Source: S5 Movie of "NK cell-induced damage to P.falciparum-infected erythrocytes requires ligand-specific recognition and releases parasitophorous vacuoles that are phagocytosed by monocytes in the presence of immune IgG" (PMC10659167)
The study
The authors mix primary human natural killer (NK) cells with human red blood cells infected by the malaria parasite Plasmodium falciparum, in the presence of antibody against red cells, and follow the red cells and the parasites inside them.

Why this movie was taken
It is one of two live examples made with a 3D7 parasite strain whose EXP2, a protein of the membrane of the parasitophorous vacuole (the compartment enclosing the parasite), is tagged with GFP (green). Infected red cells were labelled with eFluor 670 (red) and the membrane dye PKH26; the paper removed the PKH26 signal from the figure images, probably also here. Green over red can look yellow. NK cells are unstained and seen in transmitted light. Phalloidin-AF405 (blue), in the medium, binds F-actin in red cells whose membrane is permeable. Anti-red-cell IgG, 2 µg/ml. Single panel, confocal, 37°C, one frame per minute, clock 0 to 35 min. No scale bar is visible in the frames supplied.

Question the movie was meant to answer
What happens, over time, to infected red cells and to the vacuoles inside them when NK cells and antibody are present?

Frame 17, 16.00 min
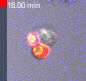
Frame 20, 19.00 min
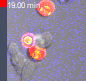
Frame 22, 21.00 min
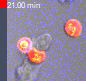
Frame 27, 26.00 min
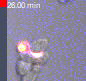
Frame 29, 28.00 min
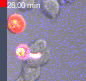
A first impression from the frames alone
Abrupt lysis of the second red cell, with a vacuole-sized EXP2-GFP body appearing on the far side of the NK cell that had just engaged it. Frames show: at 22 min the red cell is full of eFluor 670 and lies between two unstained cells. At 23 min it is a thin band bright in all labels, and a faint spot lies beyond the lower unstained cell. By 24 min that spot is a sharp body with EXP2-GFP and eFluor 670, about as wide as the earlier vacuole ring. Inference: the vacuole was ejected whole and passed over, under or along the NK cell within one to two minutes. The breach would then be larger than perforin pores, which are nanometre-scale, so pressure from NK cells on both sides, or elastic recoil of the host membrane, may tear it open. This looks like forced exit of a parasite compartment rather than simple leakage.

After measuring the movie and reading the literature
Lysed infected red cell lets out parasite compartment
In one of the two red cells seen to break in this movie, the compartment holding the parasite appears as a separate body outside within one to two minutes; this is real, and it is the very event the paper marks in its figure.

When natural killer (NK) cells attack antibody-coated red cells carrying malaria parasites, the host cell breaks, but the compartment holding the parasite can survive. The finding describes one such break at 22 to 24 minutes. The pixels bear it out, for one event: of two red cells lysed in this movie, one let its vacuole out and one kept it. How it got out cannot be tested here, for want of depth, speed and a membrane marker.

At 22 min the second red cell still holds its dye and excludes phalloidin. One frame later its red, blue-negative area is gone and a collapsed, phalloidin-positive band lies there. In the same frame a faint spot appears below, and in the next a sharp body, positive for EXP2 and eFluor, as wide as the vacuole still in the first ghost and without phalloidin. No other free body is found in the field in frames 1 to 23, and the same test finds the free vacuole marked by the authors in S4 from frame 14 on. That the body is the second cell's vacuole is an inference, but a strong one.

The dramatic part is weaker. The body ends only some 4 µm, about a red-cell radius, from its last place inside the cell, and had already shifted towards that edge before lysis. By eye, the third NK cell was to the lower left at 22 min and then lay in the gap, so the vacuole may simply have been left outside while that cell moved in. A texture measurement could not confirm this, and green in the band does not settle whether some vacuole membrane stayed behind.

A 3 µm body leaving whole implies an opening far wider than a molecular pore. That is reasoning, not observation: no tear is resolved. Squeezing and recoil remain possible. In S4 a free vacuole appears two frames after phalloidin entry without an evident two-sided squeeze. Perforin is also a doubtful yardstick: purified granulysin, rather than perforin, lyses late-stage infected cells, as the paper's discussion says.

The paper reports the event outright. Fig 5D prints these frames with an arrow on the phalloidin-positive cell, an arrowhead on the free vacuole and an asterisk on the intervening NK cell; the text gives the same order and timing. Fig 6 counts release by flow cytometry, and electron microscopy shows free vacuoles and a red cell flanked by two NK cells. What is left is an untested mechanical idea from a single event.

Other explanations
1. Forced ejection by squeezing between two NK cells (first reader). For: cell 2 is touched on both sides and narrows (200 to 160 px, frames 22-23), and the vacuole shifts away from the first NK cell before lysis. Against: net movement about 4 µm; in S4 a free vacuole appears without an evident two-sided squeeze; no force readout. About 0.2 as a major contributor.
2. Elastic recoil of the host membrane after a pore-nucleated tear. For: the band is collapsed by the next frame. Against: the first ghost stayed round and kept its vacuole (1 of 2); not resolvable at this frame rate. About 0.3; compatible with the best explanation.
3. Body arrived from elsewhere or settled into focus. For: faint then sharp, and it goes in and out of focus later. Against: no free body in the field in frames 1-23, timing, size. About 0.1.
4. Vacuole still in the band, body a fragment. For: band green is not excluded as EXP2. Against: no ring in the band, body as wide as a whole vacuole. About 0.1.
5. Programmed parasite exit coinciding. Against: one vacuole-sized body, no merozoite spray. About 0.03.
6. Splice or compression artefact: persists over many frames and is in the published figure. Under 0.01.

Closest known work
PMC10659167 (source, opened): the same event, same movie, same reading. Left over as new: only an untested idea about the mechanical cause and size of the opening.
PMC8170093 (opened): purified granulysin lyses late-stage infected red cells, perforin mainly uninfected and early ones; perforin is therefore probably not the main lytic agent here. No whole-vacuole exit in the passages read.
PMC6019063 (opened): earlier NK antibody-dependent lysis of infected red cells with live imaging; no vacuole release in the passages read.
PMC9184626 and PMC10869718 (abstract only, not opened): mechanical activity at killer-cell synapses aids killing of other targets; analogous to the squeeze idea, not red cells or vacuoles.
PMC3117855 (abstract only): biophysics of parasite exit, a different, parasite-driven trigger.

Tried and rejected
Body in its zone before lysis: nothing above scatter (maximum 21 against 83-85 at frame 25). Free body anywhere before lysis: none convincing in frames 1-23, with S4 as positive control. EXP2 in the band by green/blue ratio: ranges overlap, inconclusive. Third NK cell's movement by texture: uninformative. Repeats or splices: frame differences 14.7-19.7, no duplicate. Fluorescence loss abandoned because of clipping. Searches for NK-driven vacuole release found only the source paper.

